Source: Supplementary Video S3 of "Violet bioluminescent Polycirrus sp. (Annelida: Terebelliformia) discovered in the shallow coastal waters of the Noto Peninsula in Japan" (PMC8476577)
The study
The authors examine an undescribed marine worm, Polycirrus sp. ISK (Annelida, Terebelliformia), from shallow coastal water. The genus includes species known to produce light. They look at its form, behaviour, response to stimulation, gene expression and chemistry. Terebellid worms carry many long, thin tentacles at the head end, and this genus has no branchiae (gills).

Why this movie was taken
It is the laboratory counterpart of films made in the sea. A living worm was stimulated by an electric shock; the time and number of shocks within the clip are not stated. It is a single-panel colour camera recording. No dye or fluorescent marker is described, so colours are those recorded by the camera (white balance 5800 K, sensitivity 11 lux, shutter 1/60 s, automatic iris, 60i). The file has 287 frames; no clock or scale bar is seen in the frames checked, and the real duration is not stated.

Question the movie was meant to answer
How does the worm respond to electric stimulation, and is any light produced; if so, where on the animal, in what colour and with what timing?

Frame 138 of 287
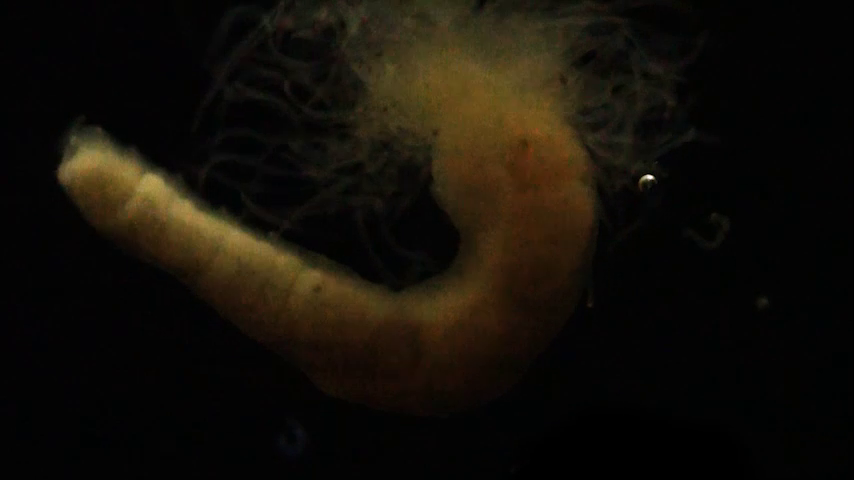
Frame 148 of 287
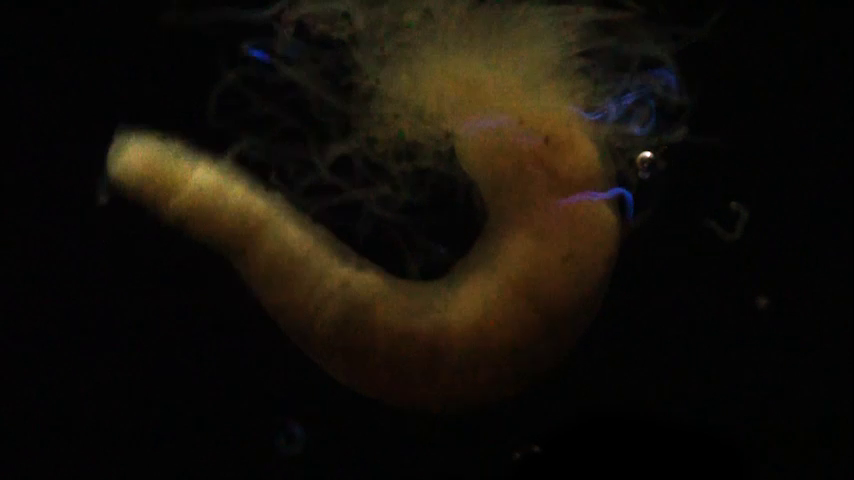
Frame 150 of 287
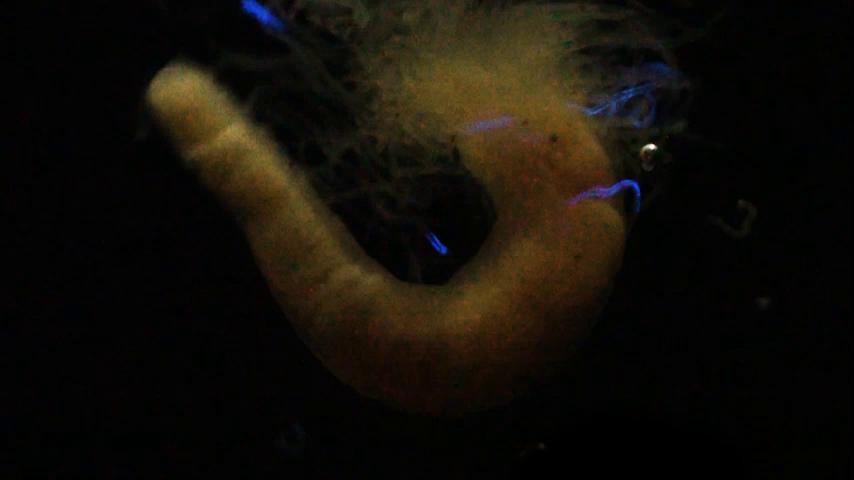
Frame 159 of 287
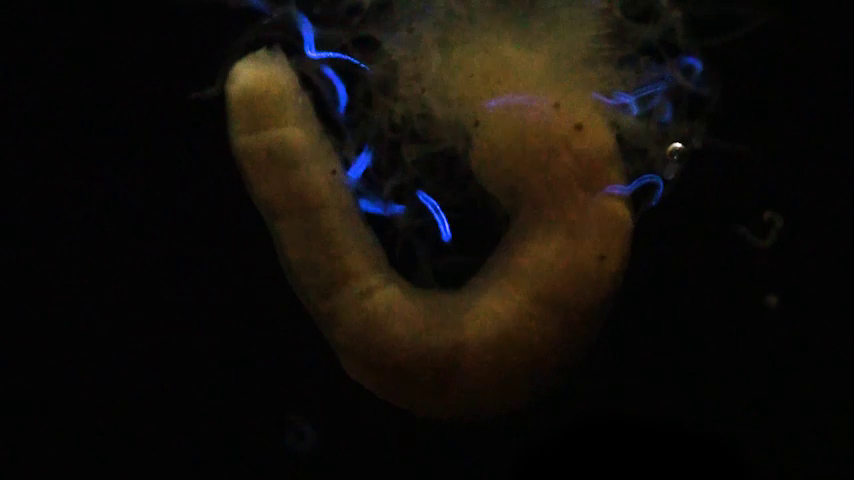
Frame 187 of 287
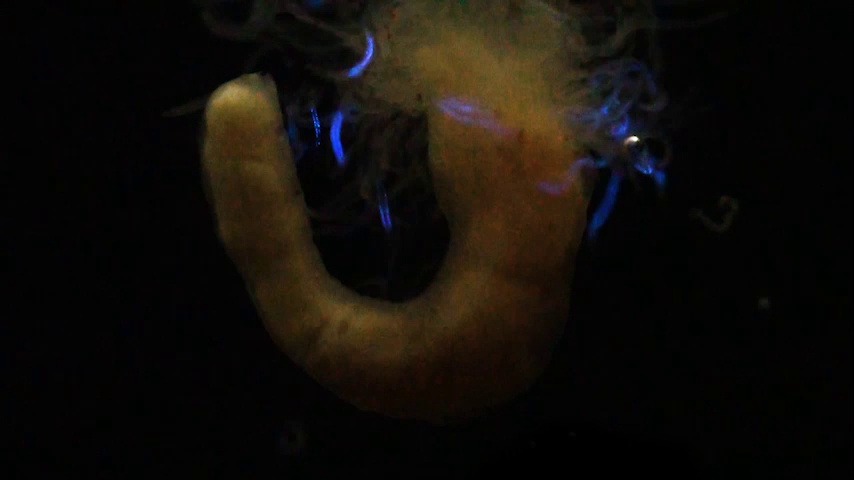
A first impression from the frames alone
Paired bright lines seem to close around the tentacle end, suggesting an outlined emitter. Seen: this piece shows two bright lines with a darker centre that stay parallel while it curves and straightens (150-180). At 156-164 they appear to meet at a bright blunt lower end. Two neighbouring tentacles would be unlikely to do this. Inference: either the margins of a grooved tentacle emit, or a thin luminous skin surrounds a dark core, since a glowing shell looks brighter at its edges. The notes consider only margins. The hook at 229-237 lacks the pattern, so type, angle, focus or saturation may matter.

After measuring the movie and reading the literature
Some worm tentacles glow along two parallel lines
When this worm is shocked, some of its thicker tentacles appear as two bright parallel lines that merge near one end, but most lit pieces in the film show a single band, and the cause of the double line is untested.

The tests that would decide this question, turning one lit tentacle about its axis and sectioning it to find the light cells, cannot be run on this movie. One count also speaks against a general rule. In every tenth frame, only 9 of 70 lit piece-frames show two lines along at least half their length. Among the 13 sharpest it is 6, and four of those six are the piece under study. So the claim is limited to some tentacles of one worm.

For that piece the first reader saw correctly. From frame 150 to 184 it is drawn as two lines. From 152 they stay about 5-6.5 px apart in a band about 9-11 px wide while it bends and straightens. The centre is darkest late, when few pixels are saturated, so clipping did not make it. The lines merge at the lower end over about 5-8 px, less clearly at 174, 180 and 184. A closed outline is possible but unresolved.

By eye a hairpin, a thick left piece and a thin filament also show two lines. Their profiles give spacings of about 5-6, 4-7 and 3 px; in the filament 19 of 34 lit rows are double at frame 187. The plain hook at 227-240 is softer, and equal blur removes most or all doubles from the target, so defocus can explain it. Defocus does not explain five sharp, narrow single pieces. Among the sharpest, wide pieces are double in 6 of 8 and narrow in 0 of 5, a split chosen after the fact, with four of the six being the same piece.

Margins or skin? With ordinary video gamma and none to strong sharpening, a uniform transparent shell leaves its centre at 0.50-0.72 of the edge, and one round an opaque core at 0.37-0.60. The measured middle is 0.23-0.36. That favours two stripes. Against it, still stronger sharpening, linear response or a patchy skin would fit, and the two lines rise and fall together along the piece (correlation 0.36-0.87), though their balance also shifts locally.

The species, later named P. ikeguchii, has thick grooved and thin cylindrical tentacles. Linking the lines to groove margins is inference. The source's Fig. 1D shows the pair without comment, and Fig. 2 does not image tentacles. Papers from 1916, 1959 and 1989 could not be read and may hold the anatomy.

Verdict: pattern confirmed in the named piece; stripes favoured at about 55%, skin about 28%; cause untested.

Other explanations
1. Thin luminous skin, brighter at its edges. About 28%. For: merged end, constant spacing, correlated lines (0.36-0.87). Against: centre too dark for a uniform shell at ordinary gamma. At sharpening 2 the model reaches 0.36 (transparent) and 0.25 (opaque core), so strong sharpening would rescue it; no clear dark halo is seen outside the edges, but the background is nearly black, so this is weak evidence. A patchy skin also survives.
2. Sharpening or saturation of an evenly bright band. About 5%. A sharpened flat strip stays at 0.68 or above, a solid cylinder at 0.95.
3. Two adjacent tentacles. About 7%. The low count (9 of 70) leaves more room for chance pairs; constant spacing through bending and one merged end speak against it for the target.
4. An opaque core or groove shadowing an evenly lit surface. About 5%; not separable from 1 here.
Single-band pieces: the hook (227-240) has softer edges (0.23-0.26 against 0.35-0.45 for the target), and blurring the target by 2-2.5 px to that softness removes most or all doubles. Defocus can explain the hook and the softest pieces, but not the five sharp narrow single pieces; those need thin tentacles, side view or limited resolution.

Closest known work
Nearest opened: PMC10049758. Same: names this worm P. ikeguchii, tentacles flash for about 0.1 s, thin cylindrical and thick 'deeply grooved' tentacles. Differs: passages read do not say where on a tentacle light arises; its videos were not available. Left as new: only the paired-line pattern in some lit tentacles, with no proven cause.
PMC8476577 (source, opened): the pair is visible in Fig. 1D, undescribed; cites tip flashes in P. auranticus and non-secretory flashes in P. perplexus.
PMC10124185 (opened by keyword): terebelliform tentacle nerves; no light production in passages read.
PMC12540852 (not opened): another luminous annelid.
Not reachable: Dahlgren 1916, Johnson & Johnson 1959, Huber et al. 1989 (listed); they may describe Polycirrus light cells.

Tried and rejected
Saturation as the cause of the dark centre. Sharpening of a flat strip or solid cylinder. The idea that all lit tentacles are double: rejected as unsupported, 9 of 70. Defocus as the explanation for every single-band piece: rejected, five sharp narrow ones remain. My earlier wording that the two sides light 'partly independently': withdrawn, since their fine-scale brightness is positively correlated. Spot spacing in the filament: unsafe because of row doubling. Tracker output at 186-188 discarded. S1 and S2 too coarse. Physical size not given: no scale bar in the movie.

